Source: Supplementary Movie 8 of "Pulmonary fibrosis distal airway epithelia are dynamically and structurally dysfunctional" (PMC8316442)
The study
The authors grow primary human airway epithelial cells, from people with idiopathic pulmonary fibrosis (IPF) and from controls without lung disease, as confluent layers on porous Transwell membranes at an air-liquid interface (ALI). They use time-lapse imaging to measure collective cell movement and cell shape, and test what EGFR/ERBB and YAP signalling do in it.

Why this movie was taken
It is the untreated comparison for IPF layers given a YAP inhibitor or an EGFR inhibitor, which are shown in separate movies. The cells come from distal airways (under about 2 mm diameter) of an IPF donor and received no inhibitor. Filming ran from day 14 to day 16 of ALI. Single panel, phase contrast, 20x, no fluorescent marker, so grey levels do not report any particular protein. One image every 20 min for 48 h; the red clock at top left reads hours:minutes, from 00:20 to 48:00. Scale bar 100 µm.

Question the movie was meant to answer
Do the cells in an untreated IPF layer at this stage move or stay in place, and does this change over 48 h?

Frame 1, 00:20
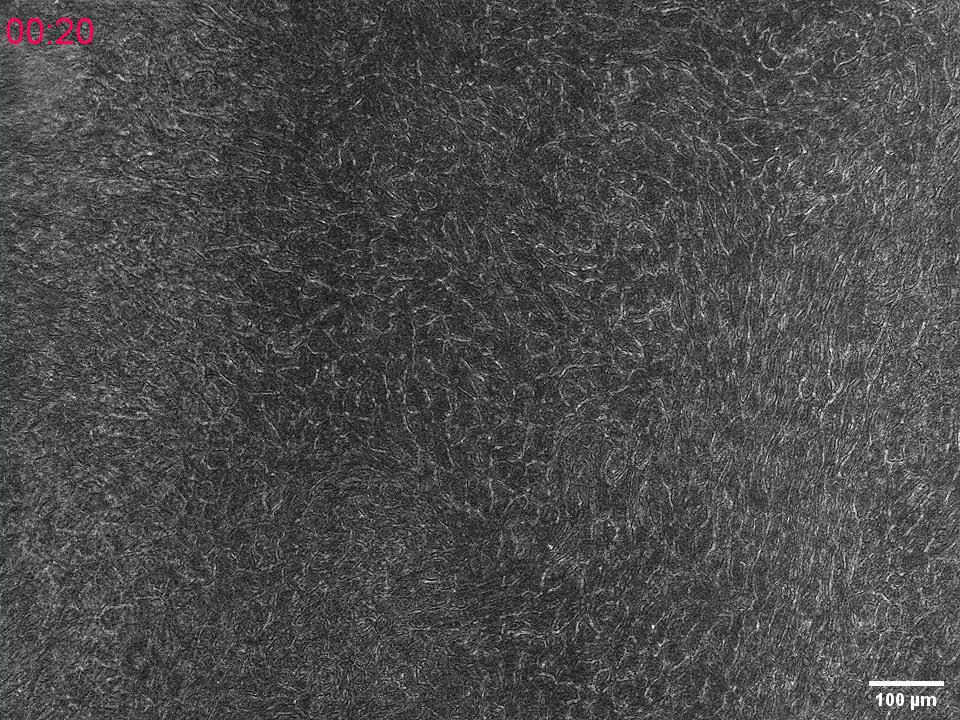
This distal airway epithelium, grown from an IPF donor's cells, forms a continuous sheet on a porous membrane, fed from below and exposed to air above. In such cultures basal progenitors adhere to the support and give rise to secretory and ciliated cells, while E-cadherin junctions coupled to actomyosin transmit force between neighbours and tight junctions seal the apical side. In other airway cultures, a maturing layer usually jams: its cells become compact and cage one another. Unjammed cells tend to be elongated and migrate cooperatively without breaking the sheet. EGFR/ERBB signalling and YAP, which responds to mechanical tension and crowding, could keep cells in that migratory state. With neither pathway inhibited here, the movie tests the layer's own behaviour from day 14 to 16.

At the start the layer is confluent, with no wound or free edge to invite migration. Its cells do not form a uniform cobblestone: many borders, outlined by refraction, run long and thin, and neighbours share an orientation over a hundred micrometres or more, bending into curved bands, beside regions with less order. Such alignment probably reflects collective stress or flow, but it could also be left from earlier movement. One frame cannot tell whether the cells are moving now.

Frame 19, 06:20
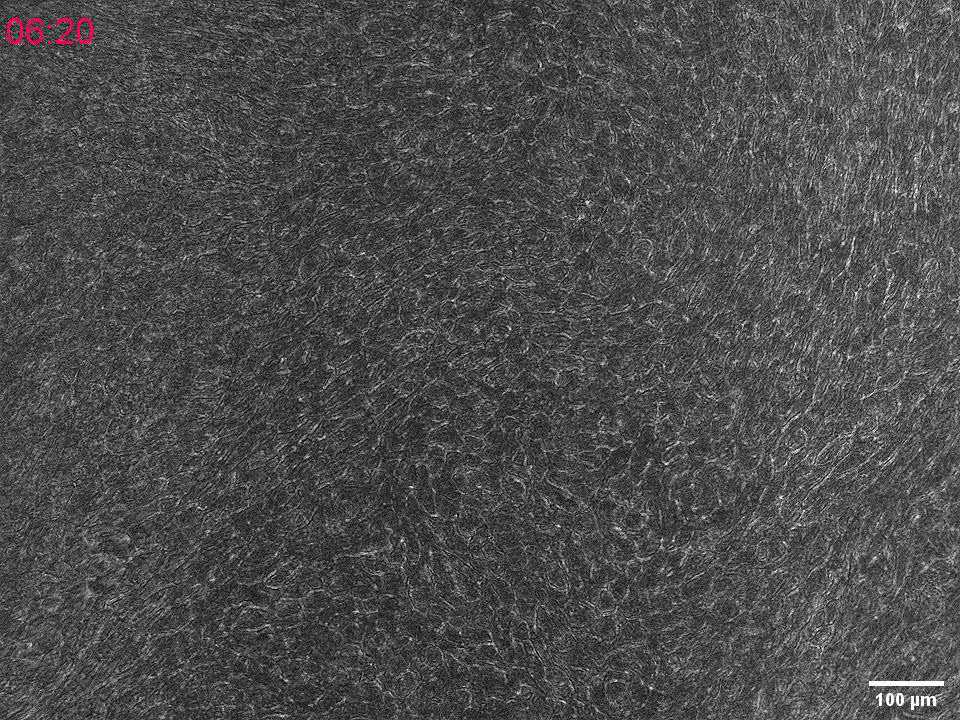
The layer is flowing: its cells migrate as a continuous, unjammed sheet with no free edge to move into. Tissue moves throughout the field at a median of about 75 µm per hour, after a slower start near 55. A smooth patch of unknown identity, near the corner at the start, is among the slowest parts: it travels about 125 µm between 01:20 and 04:20, roughly 40 µm per hour, then leaves the field, while the long-cell band on the opposite side moves at 80-95. Small specks stay exactly in place as the tissue passes. They probably sit on the membrane, so the cells are crossing their support and stage drift is not the cause.

The band's cells lie broadly along their travel, but those in the middle lie more across it, so the alignment seen at the start accompanies flow without simply pointing along it. About half of the tissue in view at 06:20 has entered since the start, which explains much of the changed pattern. Cells probably crawl on the membrane with basal protrusions, too fine to resolve here, while junctions pass traction between neighbours. No gap opens, so cohesion survives the movement. Borders look fainter by 06:20, but focus could cause that, so it is not evidence of jamming.

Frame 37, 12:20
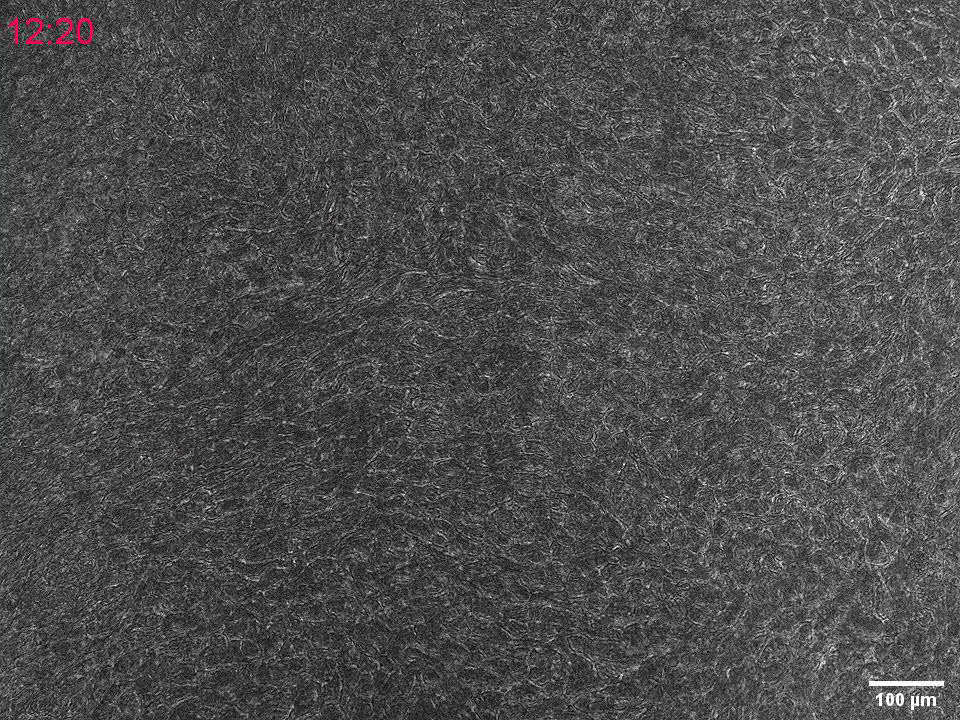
The layer keeps flowing at a steady 70-75 µm per hour, with no sign of settling by 12:20. Cells travel about 400 µm in these six hours, so roughly half of the tissue now in view has entered since 06:20. The band of long, obliquely aligned cells along one side first steepens and is then largely carried out ahead; its inner boundary retreats although the tissue there moves forward rather than outward. Rounder, less ordered cells occupy its place. Meanwhile, a curved sheet of aligned cells spreads through the middle of the layer, and cells below it come to lie nearly at right angles to the band's former direction.

Replacement by new tissue therefore accounts for much of the change. Tissue that stays in view also changes orientation, because neighbouring parts travel at different speeds and shear one another; cells are probably exchanging neighbours as they do so. Local rounding does not show jamming, since the rounder tissue moves as fast as the rest. The sheet stays closed, consistent with junctions that remodel without letting go.

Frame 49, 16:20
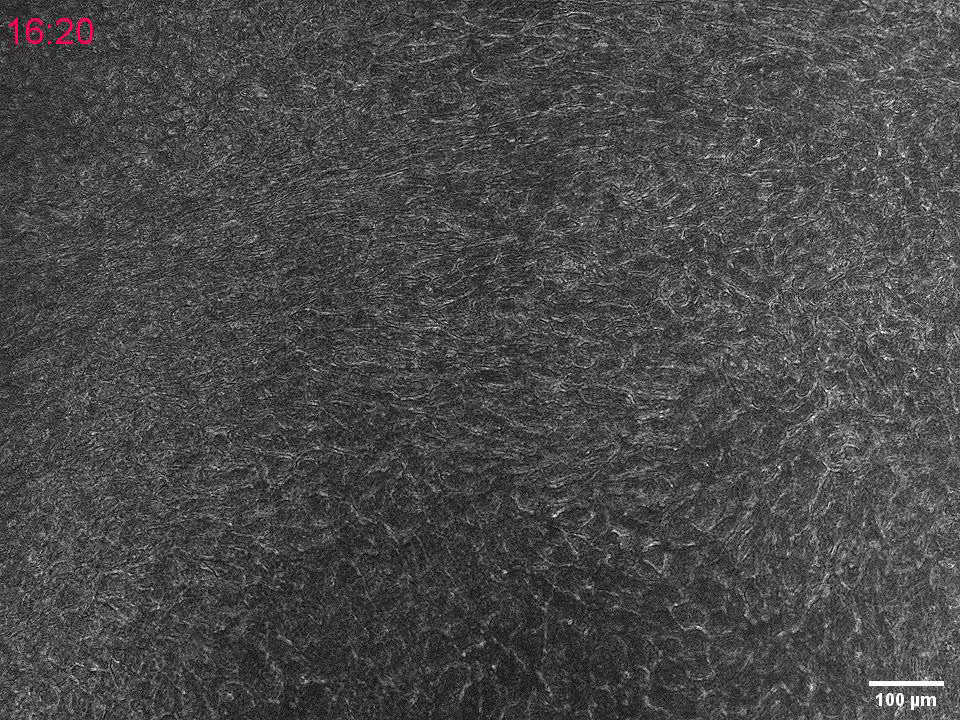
The layer is still flowing at 16:20, at about 65 µm per hour, and the flow now fans out. Tissue on the two flanks of the far side heads in diverging directions, and in the far corner of the fine-textured flank it slows to about 35 µm per hour. A region of broad, spread cells with widely spaced borders comes in from the rear around 14:20, and its front advances by more than 100 µm over the next two hours. Ahead of it, the long cells that spanned the middle of the layer shift away in the same direction and align into a wider band. On one flank, cells that were disordered at 12:20 now stand steeply alongside the broad cells.

The band's cells lie largely across the direction of advance, so elongation does not simply point along travel. The fanning flow widens the tissue by about 6% per hour and shortens it by 3-4% per hour along its path, so sideways stretch, with pushing from behind, probably draws these cells out. The broad cells probably occupy a less crowded part of the sheet, a state that favours YAP activity in other epithelia, though nothing here reports YAP. A change in focal plane could exaggerate their size, but not the realignment around them. No gap opens.

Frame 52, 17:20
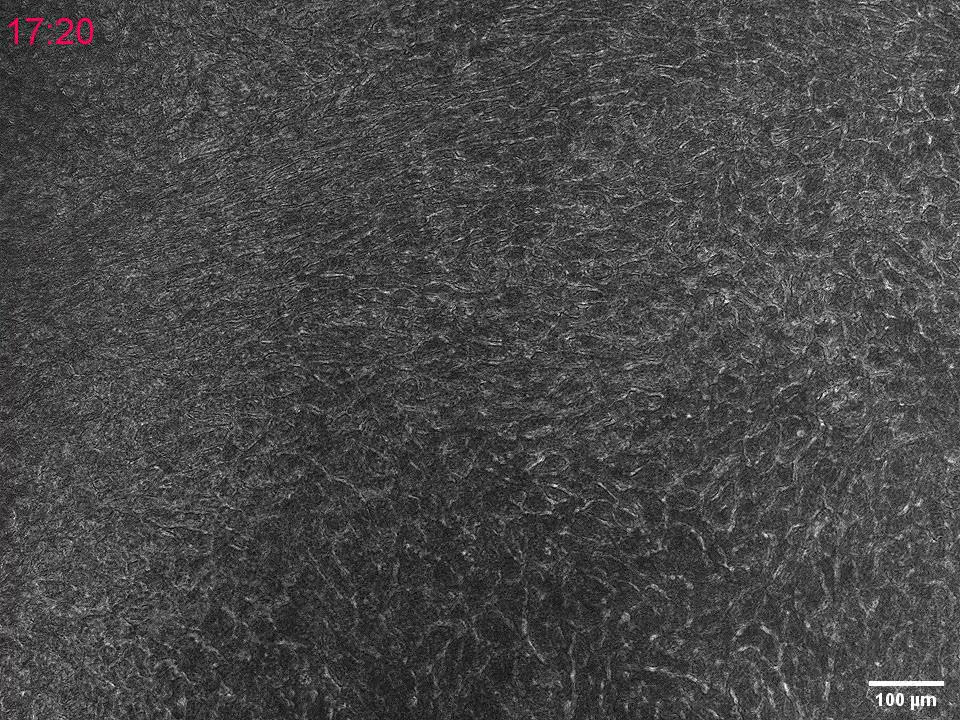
The layer keeps flowing, with no sign of jamming across most of it. A whorl of curved borders on the flank and a bright border near the front of the broad cells each move about 60 µm in the hour, in line with 60-75 µm per hour for the tissue around them. Because the whorl stays recognisable as it travels, neighbouring cells are probably moving together there, with junctions holding them in register. The far corner of the fine-textured flank lags, however, at only about 25-30 µm per hour, so the sheet is sheared between slow and fast parts.

The broad cells now fill more of the field behind the front, and rounded or polygonal outlines with wide spacing become clearer on the flank, where the borders at 16:20 were finer and tangled. Those cells may be spreading as the flow stretches them, or broader cells may be arriving from behind; sharper focus could also add to the contrast. Long cells still form the band ahead, and steeply aligned ones persist beside the broad region. The layer can therefore hold different cell shapes, and different speeds, within one closed sheet.

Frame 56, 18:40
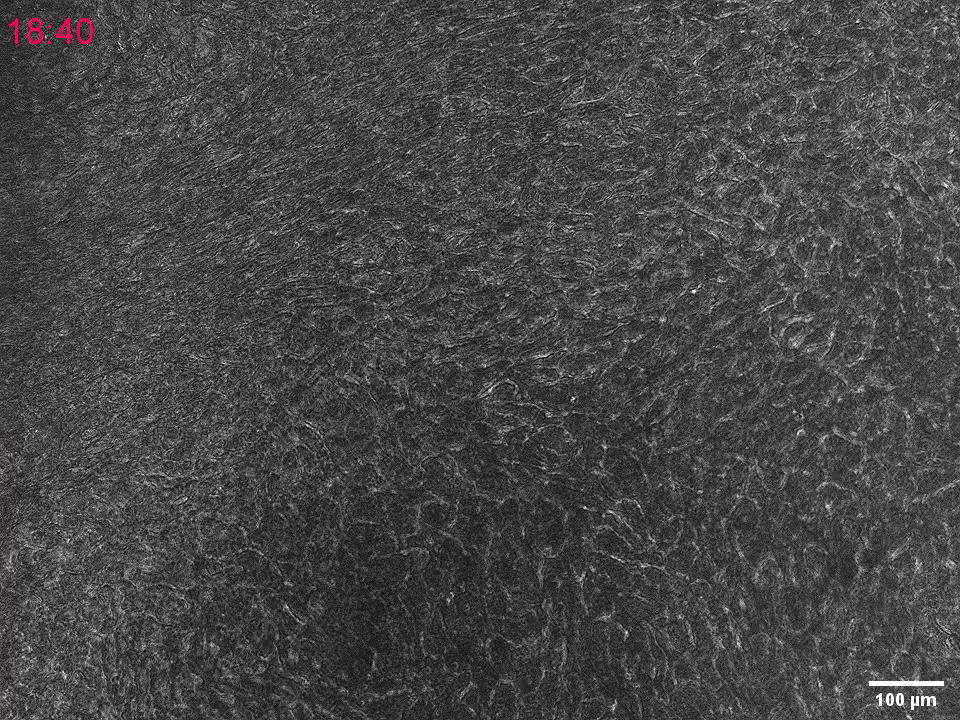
The layer keeps flowing, and its speeds now differ about threefold from place to place. The flank whorl and a looped border near the front of the broad cells each appear to travel about 100 µm in these 80 minutes, roughly 70-85 µm per hour, and the tissue around them moves at 75-80. The far corner of the fine-textured flank moves at only about 20-25 µm per hour, so that part has nearly paused while the broad-cell stream has sped up a little.

Shape differs along the flow. Ahead, the band of long, closely packed cells tilts further, while beside it tangled borders on the flank give way in part to obliquely aligned ones. Behind the front, many broad cells' borders stand steeply, closer to the travel direction. The broad-cell stream leans toward the slow corner, and tissue running into a slower region would shorten along the flow and widen across it, whereas cells drawn out behind would lengthen along it. That probably explains the contrast. The sheet stays closed, so junctions probably remodel as cells shear past one another.

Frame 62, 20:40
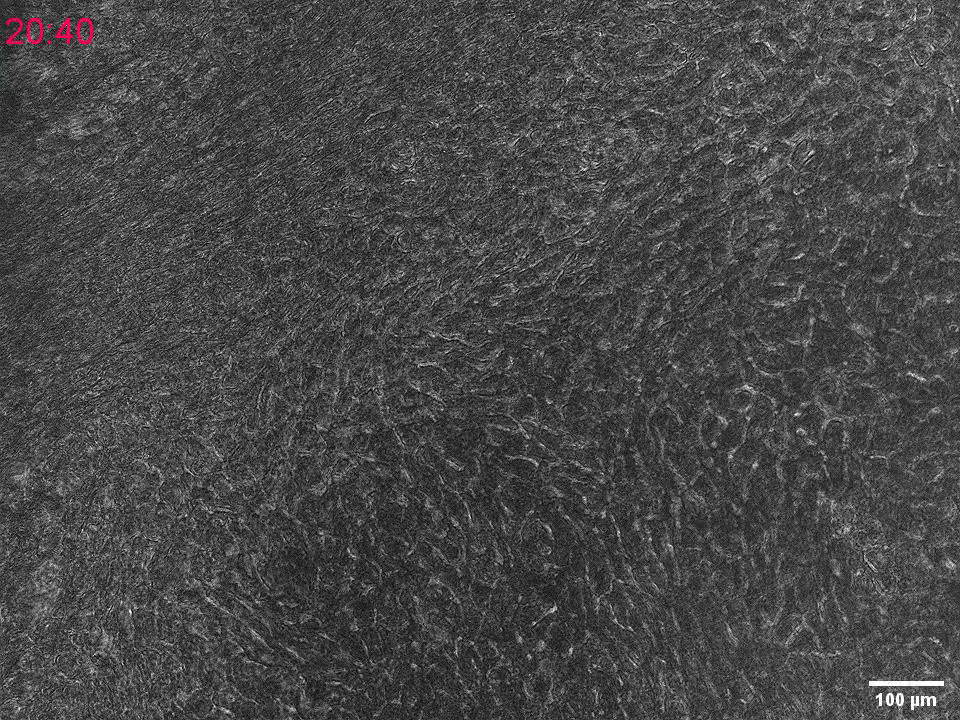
The layer keeps flowing at about 67 µm per hour, and the corner that had nearly paused picks up again, from about 22 µm per hour at 18:20 to about 47 by 20:20. A steep border in the broad-cell flank can be followed for roughly 100 µm between 19:20 and 20:40, about 70-75 µm per hour, and the whorl ahead of it first travels at a similar or slightly higher speed. This shows no slowing, and no clear trend of acceleration in the broad-cell stream beyond 18:40.

The whorl fades into a faint oval by 19:40 and then cannot be recognised, while obliquely aligned cells come to occupy that part of the flank. Neighbours that had moved together are probably being sheared apart and exchanging partners, although a focus change could hide the whorl too. On the opposite flank, a tangled area becomes a group of long, oblique cells. With the steep borders behind the front, these form a fan. The flow has a matching kink: the broad-cell stream heads obliquely toward the fine-textured flank, while tissue ahead turns back toward the other side, and the two converge. Unjammed motion persists without any visible gap in the sheet.

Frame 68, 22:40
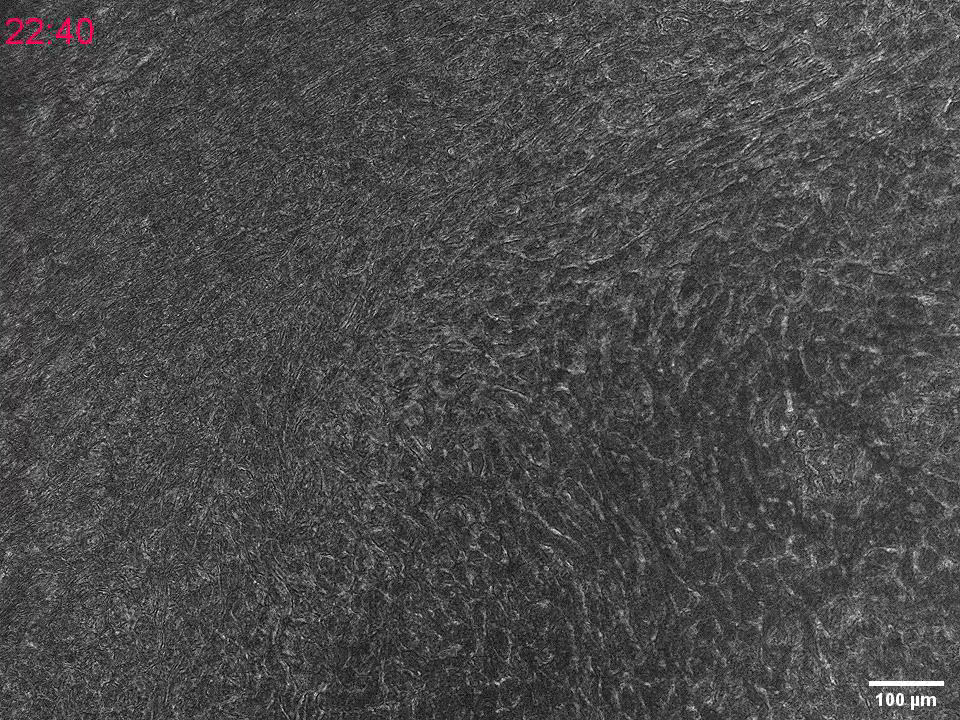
The layer is still flowing without visible slowing, and its pattern of cell shapes keeps being rebuilt. A tangled, bright patch within the broad-cell flank moves about 130 µm in these two hours, roughly 65 µm per hour, close to the earlier pace. Its identity is unknown; if it is mucus or shed cells lying on top, it may not follow the cells beneath exactly.

Ahead of this flank, long obliquely aligned cells replace many of the rounded, widely bordered ones, while steep borders beside the patch arch over it. Cells there are probably stretched and turned as the stream shears past its neighbours, though long cells carried in from alongside would look similar. In most of the layer the cells now lie more along their travel than across it. On the opposite side, the fine-textured region takes over part of the broad-cell territory. Tissue there moves obliquely toward the broad cells at about 55 µm per hour, so it is at least partly carried in; its movement also shows that fine texture does not mean jamming. No gap opens, so cohesion continues to survive this reshaping.

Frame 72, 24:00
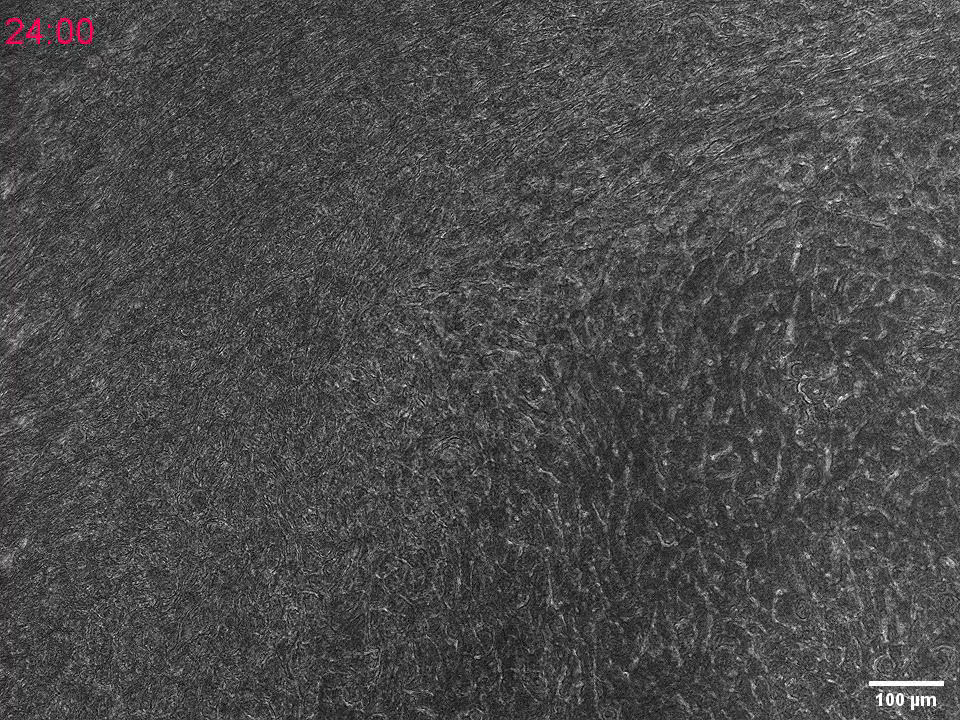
At the halfway point the layer is still flowing, with no sign of jamming. A steep border in the broad-cell flank and the tangled patch behind it both move about 100 µm toward the long-cell band in 80 minutes, roughly 70-75 µm per hour, much like the earlier pace. They keep nearly the same spacing, so the patch is probably attached to the sheet or part of it; this eases the earlier doubt about using it to measure the flow.

A rounded outline ahead of the border advances slightly less, and the gap between them narrows. That fits tissue shortening along the flow as it approaches the band, although one pair is weak evidence. The long cells ahead form a smoother arch across the path, while many oblique cells behind the front give way to steeper ones. Cells are probably being turned and stretched by differences in speed, with replacement by neighbours also possible. No gap opens, so junctions still hold the moving sheet together.

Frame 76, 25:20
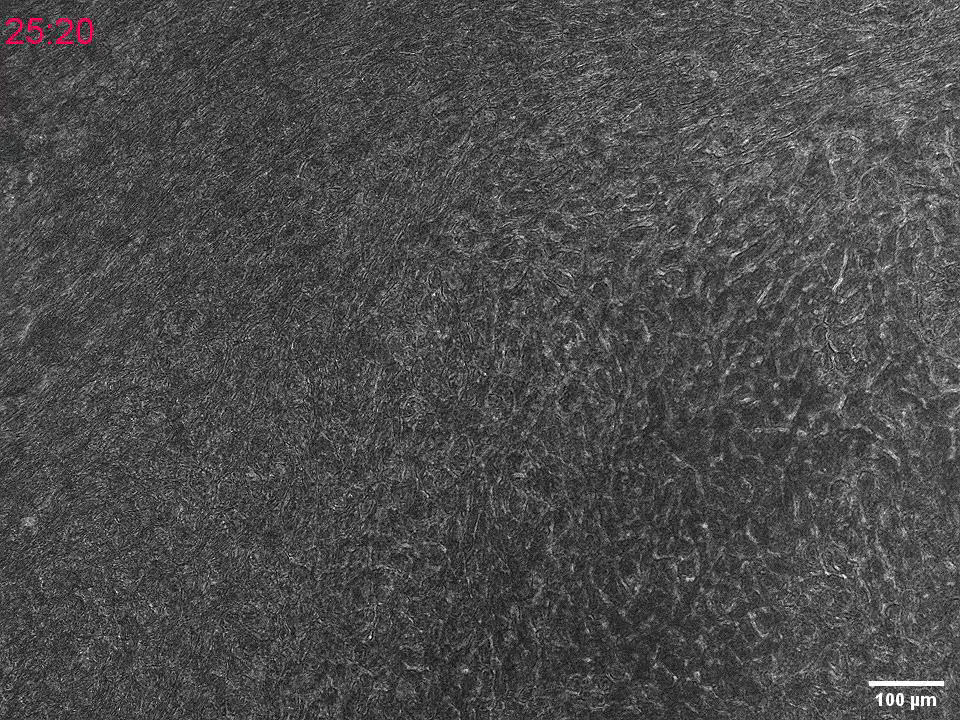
The layer is still flowing, but its stream now bends as it approaches the long-cell band. The tangled patch moves about 75 µm in 80 minutes, or 55-60 µm per hour, while the border ahead appears to travel farther and tilts toward one side. The sheet around the patch follows the same course: between 24:00 and 25:20 it slows from about 63 to 47 µm per hour and swings sideways. Tissue on either side of the patch turns with it, so the patch is moving with the cells, and its lower speed reflects a deflection of the sheet. One interval of local slowing does not establish jamming, especially as the arch ahead moves at 60-70 µm per hour.

Around that border, many steep outlines give way by 25:00 to parallel oblique ones, continuous with the arch of the band. Cells are probably rotating and shearing as the stream is deflected along the band. Farther back, shorter, rounder and crosswise outlines replace many steep ones, which suggests relaxed stretch or newly arrived cells, though a focus change could select different borders. No gap opens, so cohesion persists through the turn.

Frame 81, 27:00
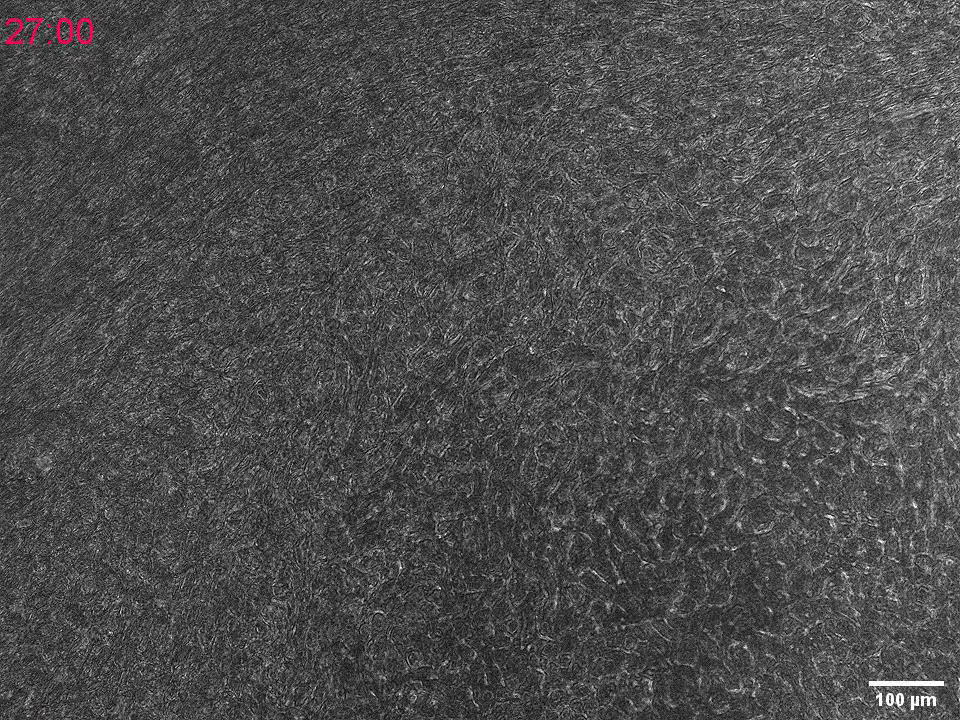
The layer is still moving, but the stream on the broad-cell side has turned sideways, and its forward advance is slower there. The tangled patch shifts about 80 µm sideways in 100 minutes, roughly 50 µm per hour, with almost no progress toward the long-cell band by the end. A steep border just ahead drifts with it until 26:00, and tissue on both sides takes the same turn.

Behind the patch, tissue still moves obliquely forward, at about 40-50 µm per hour. It is therefore probably being squeezed along its old path and spreading sideways, which fits the crosswise borders gathered into a band behind the patch by 27:00. Ahead, many parallel oblique outlines give way to looped, mixed ones; cells may be exchanging neighbours, or focus may reveal other borders. No gap opens. Slowing could be an early step toward jamming, but continued travel and turning here, and speeds near 65-70 µm per hour in the arch ahead, show that the layer has not arrested.

